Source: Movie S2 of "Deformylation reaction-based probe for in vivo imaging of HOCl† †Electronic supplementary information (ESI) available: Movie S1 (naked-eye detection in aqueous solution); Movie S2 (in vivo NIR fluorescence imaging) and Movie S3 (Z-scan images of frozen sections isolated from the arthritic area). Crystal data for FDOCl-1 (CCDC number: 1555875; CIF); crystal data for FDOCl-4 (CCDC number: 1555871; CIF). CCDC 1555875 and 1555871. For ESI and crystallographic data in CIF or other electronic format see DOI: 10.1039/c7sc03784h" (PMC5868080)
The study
The authors make a probe, FDOCl-1, derived from methylene blue, and test whether it can report hypochlorous acid (HOCl, an oxidant made by activated neutrophils) in solution, in cultured macrophages and in living mice.

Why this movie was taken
It is part of the test in a mouse arthritis model. λ-Carrageenan was injected into the right ankle to cause inflammation; the left ankle got none and is the control. Four hours later both ankles were injected with the same amount of FDOCl-1 (100 µL, 1 mM). The probe is designed to be dark until HOCl converts it to methylene blue, which emits in the near infrared (excitation 635 nm, collection 720 ± 60 nm). Labels mark the normal leg (image left), the arthritis leg (image right) and the syringes with probe below. Frames are labelled "Brightfield" or "Merge"; red is presumably the fluorescence signal laid over brightfield. Frame interval and scale are not stated.

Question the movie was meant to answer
After probe injection, does near-infrared signal appear in either ankle, where and how soon, and do the two legs differ?

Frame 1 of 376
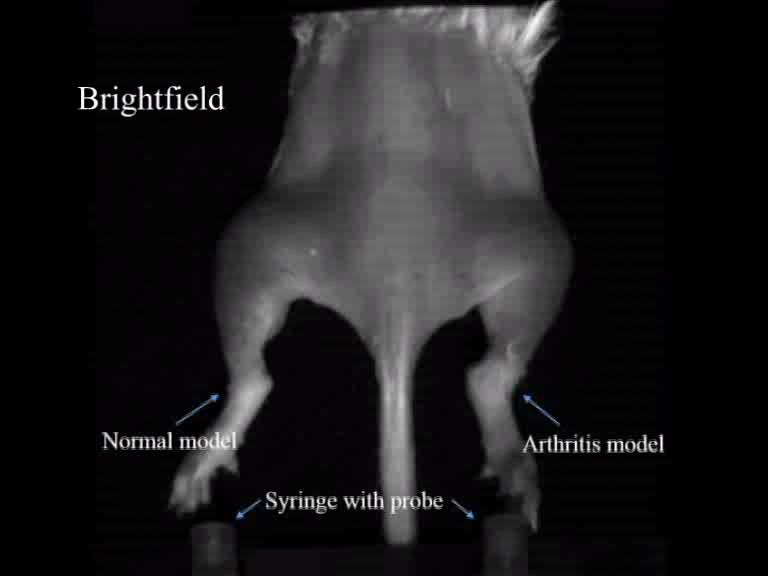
The system is a mouse's two hind ankles, one inflamed and one serving as its internal control. In carrageenan inflammation studied elsewhere, resident macrophages and mast cells release cytokines and chemokines, vessels become leaky, and neutrophils crowd into the joint and surrounding soft tissue within hours. Activated neutrophils assemble NADPH oxidase, which makes superoxide that becomes hydrogen peroxide; their myeloperoxidase then combines peroxide with chloride to make HOCl. This oxidant kills microbes but also damages host tissue, and it reacts so quickly that it stays close to the cells making it.

FDOCl-1 is a methylene blue dye held in a reduced, non-emitting form by a formyl group. HOCl strips that group and restores the conjugated near-infrared dye, so signal should report oxidant encountered by the probe, rather than neutrophil number itself.

Here the animal is seen in brightfield only, so the frame says nothing yet about HOCl in either leg. The carrageenan-treated ankle looks perhaps slightly broader at the heel, which would fit edema, but the legs lie at different angles and this is weak evidence. The labelled syringes lie beyond the paws, so the probe has probably not yet entered the tissue.

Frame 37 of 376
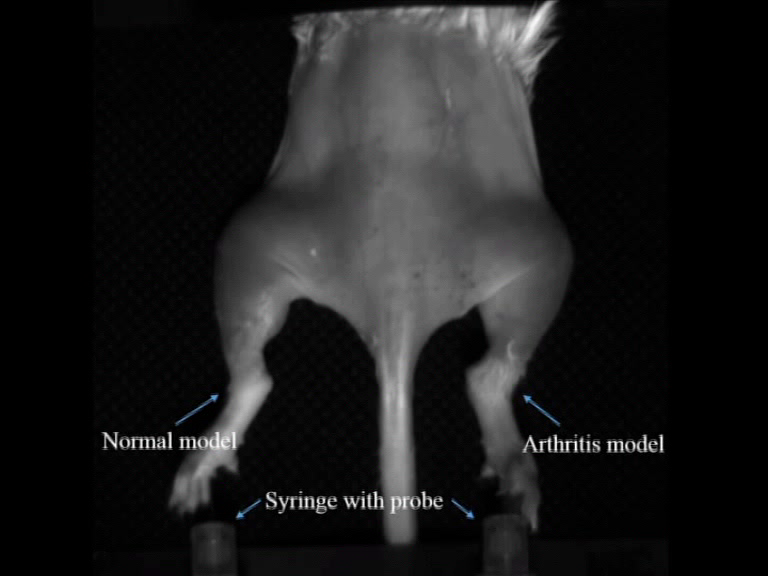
Neither ankle changed visibly over this interval: the hind limbs hold the same posture and outline, and the syringes still sit beyond the toes, so the probe has probably not yet been delivered. The stillness fits an anaesthetised animal, but it could equally be a single brightfield picture held on screen, so it says little about physiology.

The "Brightfield" label has now gone, with no fluorescence overlay in either leg or in the syringes. If the fluorescence channel is already included, the dark syringes would fit FDOCl-1 staying in its formyl-capped, non-emitting form until oxidised, but nothing here confirms that it is. The inflamed ankle may well be making HOCl at this stage, four hours or so after carrageenan, but without probe in the tissue that chemistry stays invisible. Darkness in both ankles is therefore not evidence that oxidant is absent.

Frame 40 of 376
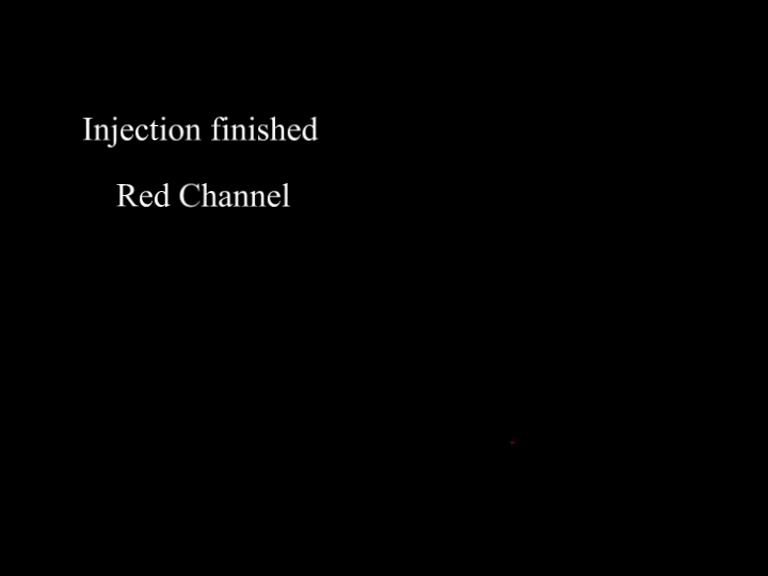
Both ankles now contain FDOCl-1, according to the "Injection finished" label, so the probe can begin meeting whatever oxidant the tissue makes. Almost all of it still seems to be in its formyl-capped, dark form. In the fluorescence channel alone, the only signal is one faint speck, which falls in the middle of the carrageenan-treated foot, between heel and toes, if the animal has kept its earlier position. The normal leg shows nothing.

The speck may be the first methylene blue released where HOCl from activated neutrophils meets the injected probe. A trace of already oxidised dye at the needle site, or noise, could look the same, and one dim point cannot separate these. If it is real, the small area would fit a probe bolus that has barely spread and an oxidant consumed close to its source.

Darkness in the normal ankle now carries some weight, since probe is reported to be present, but it is too early to call a difference between the legs.

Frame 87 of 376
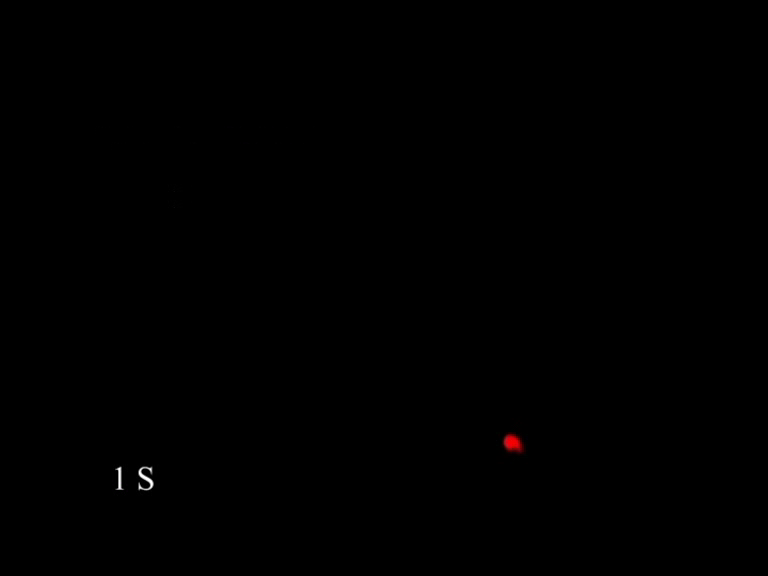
The inflamed foot has begun converting FDOCl-1 to methylene blue, and it does so almost at once: the faint speck grows at nearly the same spot into a compact bright patch, with the clock at only 1 s. Because it persists and grows at one site, I can now drop noise as an explanation. The normal leg stays dark despite the same dose, so the legs now differ, as expected if HOCl from activated neutrophils uncaps the probe. Already oxidised dye in the probe stock should have lit both legs, though uneven needle depth or delivery could still matter.

The growth is not steady. About midway the spot reaches its largest size, then loses roughly a third of its lit area before the 1 s mark, and its bright centre wanders by about a quarter of the spot's width. Probe may have used up the oxidant near the needle, or the dye may be diluting or being reduced to its colourless leuco form. A small limb movement or a change in illumination or detection could produce the same drop, and the wandering centre favours one of these. The compact area probably marks where concentrated probe first meets oxidant, rather than the full extent of inflammation.

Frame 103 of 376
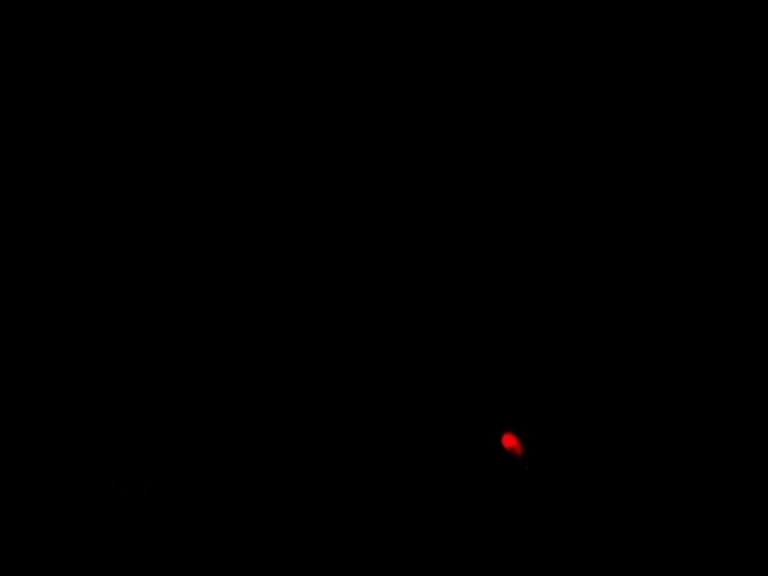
The inflamed foot keeps its pool of methylene blue, which lengthens slightly as the dim tail on one side of the spot fills in while the bright core nearly holds its place. The drop before the 1 s mark has not continued: signal recovers by about a fifth, although it stays below its early peak. Sustained reduction to leuco dye is therefore less likely as the dominant process.

The growth of the tail probably means that injected fluid is creeping along a loose tissue plane or the needle track, carrying released dye or bringing fresh FDOCl-1 to more HOCl. The frames cannot separate spreading of product from new uncapping, and the change is small.

The normal leg remains dark, which supports a real difference between the legs. Strong brightening adds little to this, because tissue outside the spot is completely black, without even the faint skin autofluorescence expected at high gain. Weak signal has probably been cut off at the display floor, so low conversion in the normal leg cannot be excluded, nor can uneven delivery. The clock is no longer shown, so I cannot give a rate.

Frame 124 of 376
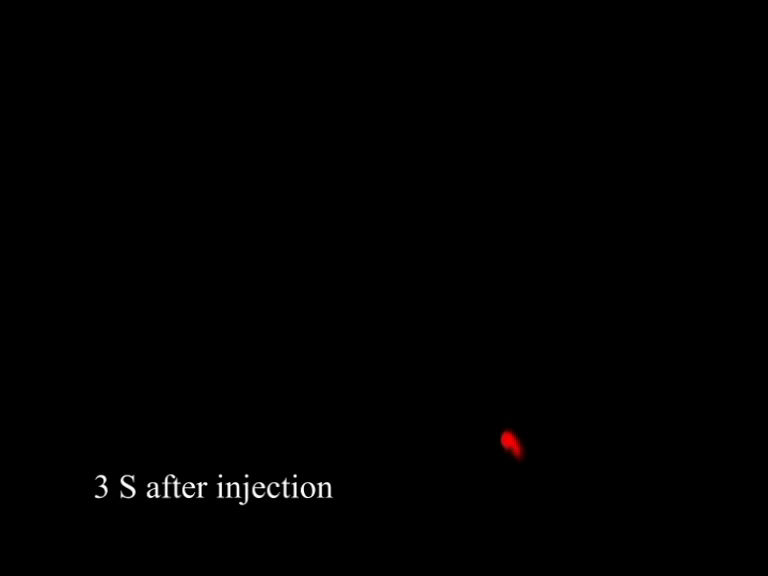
The inflamed ankle is still adding to its methylene blue signal 3 s after injection, and the gain is mostly in the tail. The tail becomes brighter and slightly longer, probably toward the toes if the limb has not moved, while the core stays in place. The change is small but continues the earlier one-sided growth.

Diffusion alone should carry a small dye only tens of micrometres in about 2 s. On an ankle, visible lengthening therefore more likely reflects injected fluid pushed along a tissue plane, or FDOCl-1 already lying there being uncapped by HOCl. Because HOCl is consumed so quickly in tissue, continued conversion would need neutrophils that are still producing it, rather than a stored pool. Dye merely carried from the core could also brighten the tail.

The normal leg shows no signal at 3 s, so the difference between the legs persists, with unequal delivery still not excluded.

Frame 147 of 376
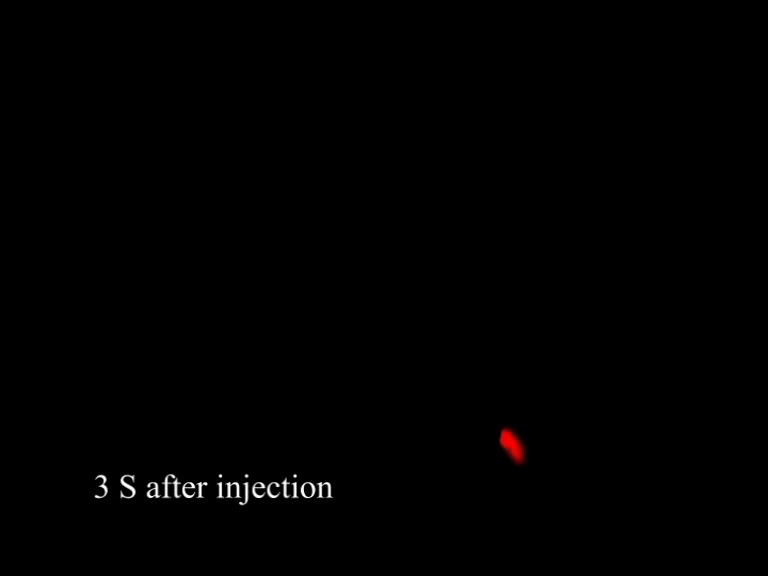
The inflamed foot now has almost as much methylene blue signal in the tail as in the core, so the two merge into one continuous streak. The gain is not steady: the lit area first falls by about a third, then more than doubles, then eases back by about a seventh. Core and tail fall and rise together, the dimmer tail more strongly. Such quick, shared swings fit a change in illumination, detection or limb position better than dye being reduced and reoxidised in step. Only the net filling of the tail stands out from them.

Dye simply carried out of the core should dim it, yet the core stays bright, which favours fresh FDOCl-1 being uncapped by HOCl along the streak, probably where injected fluid meets activated neutrophils. A core close to the display maximum could hide some loss, however. Methylene blue also self-quenches: in vials it is brightest near 40 µM and falls to about a third of that at 1 mM, the concentration of probe injected here (PMC8997777). Dilution alone might therefore brighten the tail.

The normal leg remains dark. The label still reads 3 s although the signal has changed, so it is probably a held caption, and my earlier diffusion argument based on about 2 s is less secure.

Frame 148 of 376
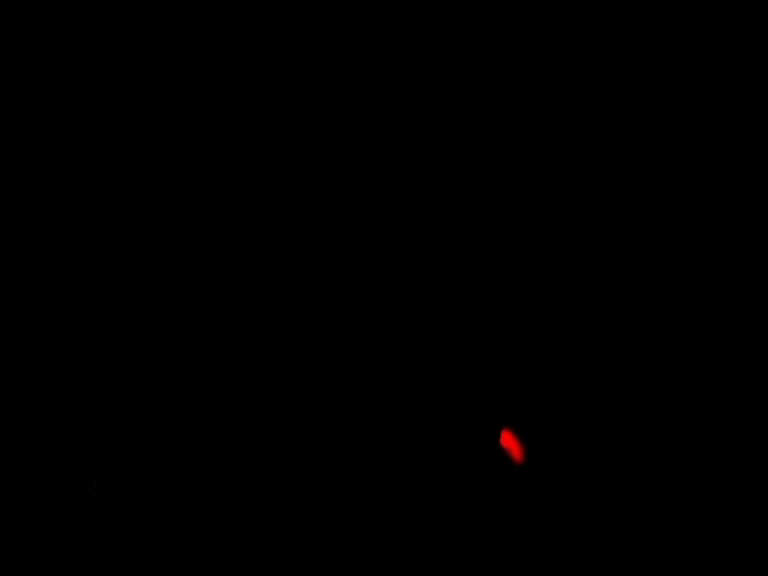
The inflamed ankle did not visibly change over this single frame step. Its methylene blue remains one continuous streak in the same place, and any slight dimming is no larger than the earlier fluctuations. Only the time caption has gone, so this frame adds nothing about the rate of uncapping.

Strong brightening shows little signal beyond the streak's edge. Converted dye therefore seems confined to a small part of the ankle, as expected if the injected FDOCl-1 is still local and HOCl is consumed near the neutrophils making it. A display threshold that cuts off weak signal could create the same sharp limit, so the streak should not be read as the full extent of inflammation.

The normal leg still shows no conversion; the faint specks revealed by brightening are remnants of the vanished caption, not dye. The difference between the legs holds, with uneven probe delivery still possible.

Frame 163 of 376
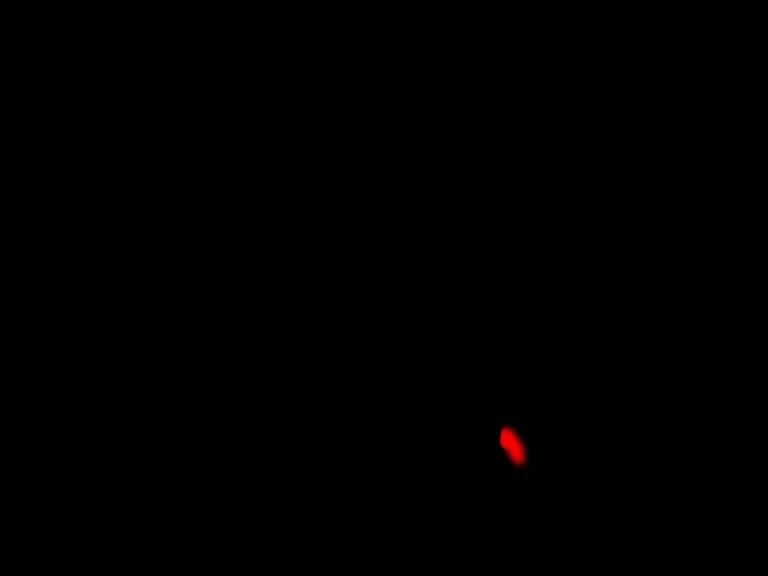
The inflamed foot is again extending its methylene blue signal, mostly toward the toe side. The far tip creeps further along the same line, the opposite end gains less than half as much, and the flanks barely move, so the whole spot has not simply shifted with the limb. Lit area rises by roughly 40% and then eases back by about a tenth, another fluctuation on top of a modest net gain.

Free diffusion should blur every edge alike, so this lopsided growth still fits injected fluid following a tissue plane or the needle track, though the opposite end is not fixed and the case is weak. The streak lengthens without obvious fading behind the tip, so new uncapping of FDOCl-1 by neutrophil HOCl at the front is plausible. Dye carried forward, or a general brightening that lifts the dim tail across the display threshold, would look much the same.

The normal leg shows no conversion even when brightened, and the specks near it have faded, as expected for caption remnants. With no clock shown, the advance cannot be turned into a rate.

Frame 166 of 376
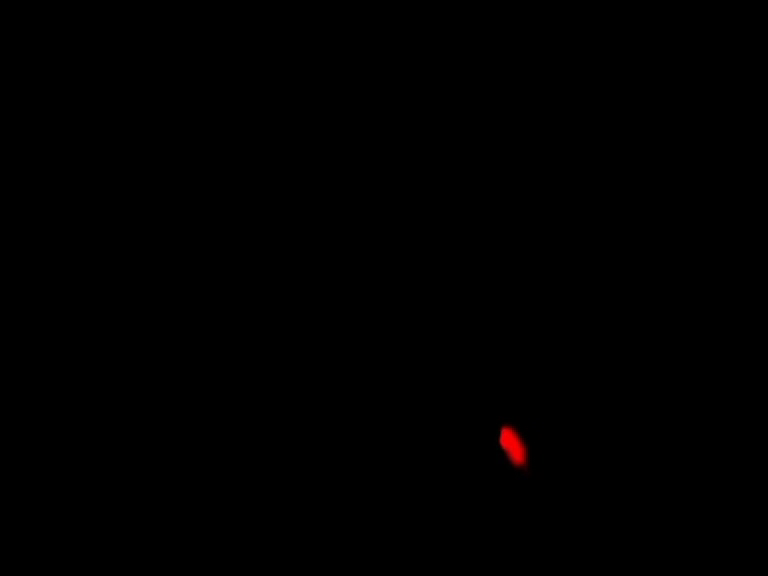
The inflamed ankle holds its methylene blue in the same streak and may have gained a little signal. The bright core now reaches nearly to the far tip and the soft flank is slightly fuller, but the outline has barely moved. Over three frames this is hardly larger than the earlier fluctuations, so I would not call it a new burst of HOCl. If it is real, the gain is within tissue already lit rather than at an advancing front. That would fit neutrophils still uncapping FDOCl-1 where it lies, although dilution relieving self-quenching could do the same.

The streak remains sharp along one flank near its original end and soft on the other. A tissue boundary, such as a tendon sheath or skin fold, may be confining the injected fluid there, or simply hiding dye behind it.

The normal leg shows no visible conversion, so the difference between the legs persists.

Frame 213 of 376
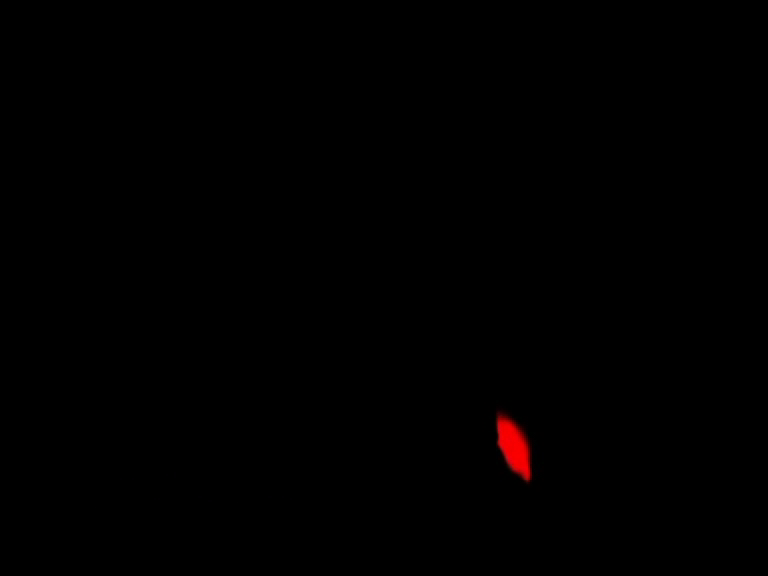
The inflamed foot now accumulates methylene blue faster than in the previous intervals: the lit area roughly doubles, with the clock showing 5 s partway through. The tail toward the presumed toe side lengthens first and then brightens to the tip. The opposite end, which had only crept, advances clearly later, behind a faint fringe, while the streak widens mainly along its soft flank.

Growth at both ends weakens my earlier picture of fluid creeping one way along a needle track. It fits better with injected FDOCl-1 already lying across a wider patch, where HOCl, probably from activated neutrophils, keeps uncapping it until each region crosses the display threshold. Outward spread of dye could still contribute, but the core shows no fading, although saturation could hide a loss.

The other flank stays comparatively sharp, so a tissue boundary there remains possible. The normal leg shows no conversion, which widens the difference between the legs, though unequal delivery is not excluded.

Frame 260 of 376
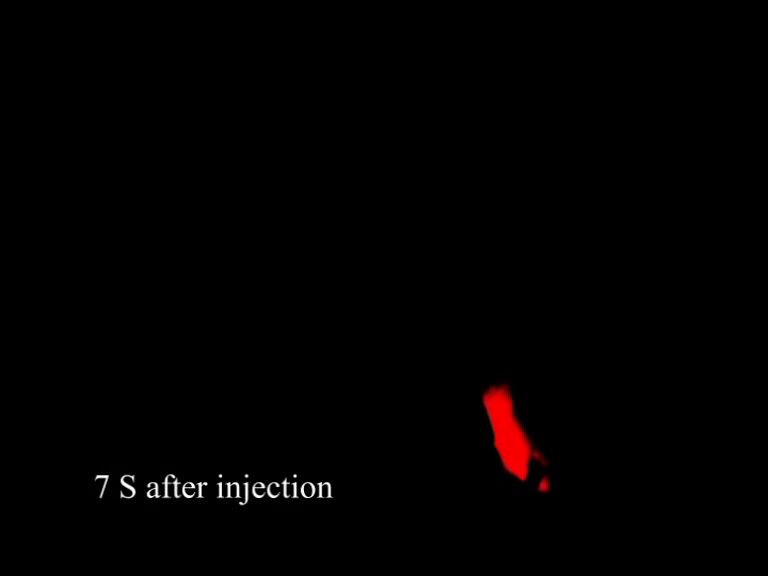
The inflamed foot keeps accumulating methylene blue, but growth now shifts to the end away from the presumed toes. That end creeps forward behind a dim fringe, extends more abruptly, then brightens in place as the clock reads 7 s. Tissue that first lights faintly and then fills in fits FDOCl-1 already lying there and being progressively uncapped by HOCl, probably from activated neutrophils, though arriving dye would look similar.

A separate speck also appears beyond the toe-side tip and enlarges. A side branch off the soft flank begins at the same time, at first barely detectable, and points toward the speck as it brightens. Because the branch was already there while almost invisible, the dark gap is more likely a bridge of dye below the display threshold than proof of a separate pocket of probe and oxidant. Fluid leaking along a tissue plane, or overlying tissue hiding a connection, is also possible. The gap does argue against a simple front spreading evenly outward from the core.

One flank stays sharp, so a boundary there remains plausible. The normal leg is still dark at 7 s, with unequal delivery not excluded.

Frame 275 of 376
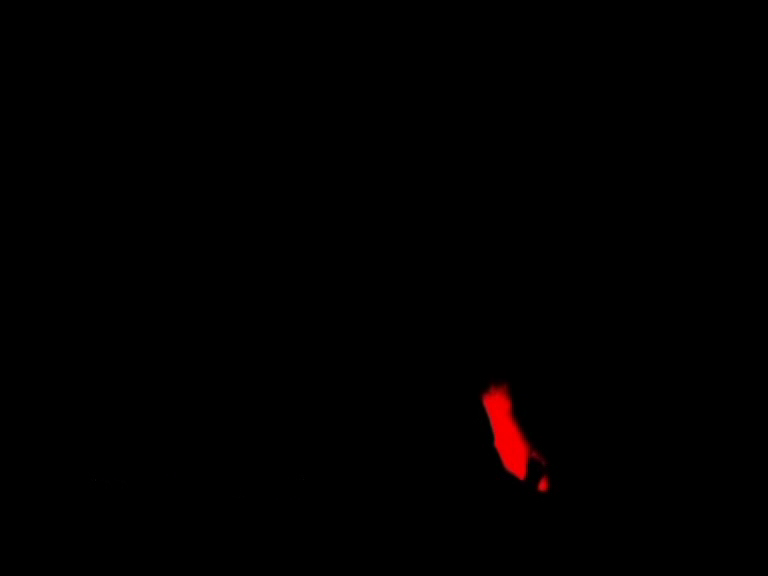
The inflamed foot shows no clear net gain in methylene blue over this interval. The streak keeps nearly the same extent, and the isolated speck beyond its toe-side tip is at most slightly fuller.

Partway through, the streak narrows, the speck shrinks and the dim side branch almost disappears, with about a fifth of the lit area lost, then all three largely recover together. Separate patches of tissue are unlikely to reduce dye to its leuco form and reoxidise it in step this quickly. A brief change in excitation, detection or limb position is more likely. The earlier dips, some of them proportionally larger, probably have the same cause, so they should not be read as oxidant running out.

The branch returns in the same place, so it is probably real dye close to the display threshold. The pause may mean that uncapping has slowed as local FDOCl-1 or HOCl runs down, but saturation could hide continued conversion in the core. The normal leg remains dark.

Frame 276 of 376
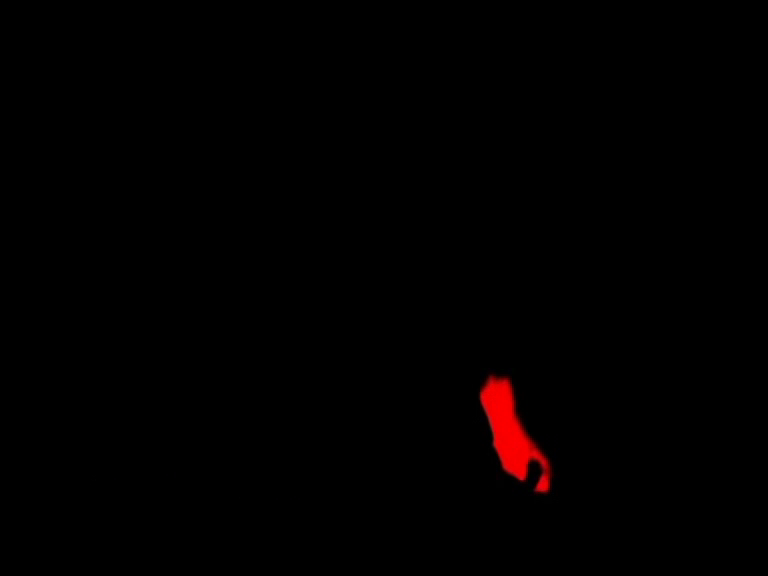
The inflamed foot now shows one connected region of methylene blue. The dim side branch has brightened and reached the formerly isolated speck, while the end away from the presumed toes fills in and the streak widens slightly. The link supports a bridge of dye that had been below the display threshold, rather than separate pockets of probe and oxidant.

The lit area rises by more than a third in a single frame step after a near-standstill, and every part gains at once, which is too synchronous for tissue chemistry alone. Shared jumps of similar or larger proportion have occurred before, when the small streak rebounded from a dip, so a change in detection is as plausible as a skip in the recording. This step goes well beyond the level before the latest dip, however, so there is probably real gain in it. HOCl, probably from neutrophils, may have kept uncapping FDOCl-1, and the apparent pause need not mean that probe or oxidant was running out.

A dark notch persists between the toe-side tip and the speck, with a sharp edge, so overlying tissue or a gap between parts of the foot may interrupt the signal there. The normal leg remains dark, and no clock is shown to give a rate.

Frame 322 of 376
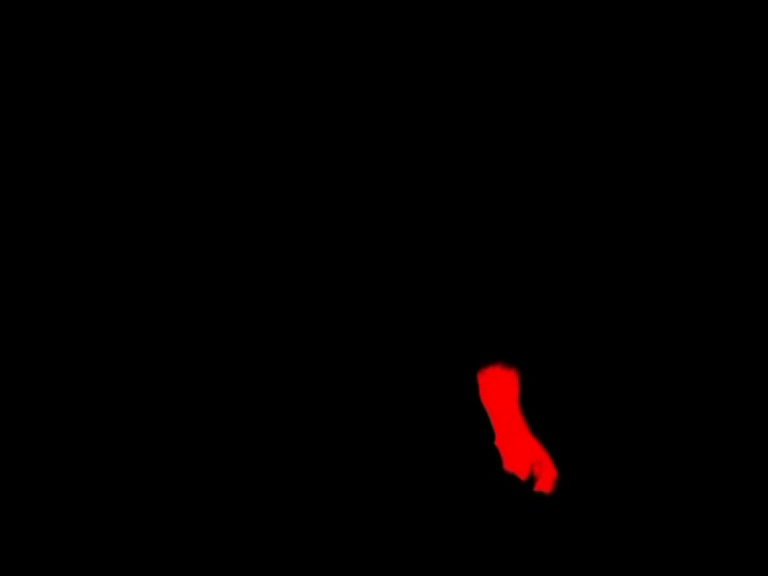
The inflamed ankle and foot keep gaining methylene blue, now gradually and on several fronts, with the lit area up by roughly two fifths over the interval. The end away from the presumed toes creeps forward and squares off as its dim corners fill in, and the side branch thickens steadily. The previous abrupt step is not lost again, so it was no passing flicker, although this cannot tell a short skip in time from a lasting change in detection. Continued growth makes exhaustion of probe or HOCl less likely.

Most of the notch lights up faintly from within and then brightens, so I correct my earlier reading: much of it was tissue below the display threshold, and only the narrow cleft still open toward the toes may be a real gap or cover. This filling in place fits FDOCl-1 being uncapped by HOCl, probably from neutrophils, although dye seeping in from both sides, or light scattered by tissue, could also contribute.

The sharp flank and toe-side edges barely move, perhaps because they are the foot's own margin. The normal leg remains dark, with unequal delivery still possible.

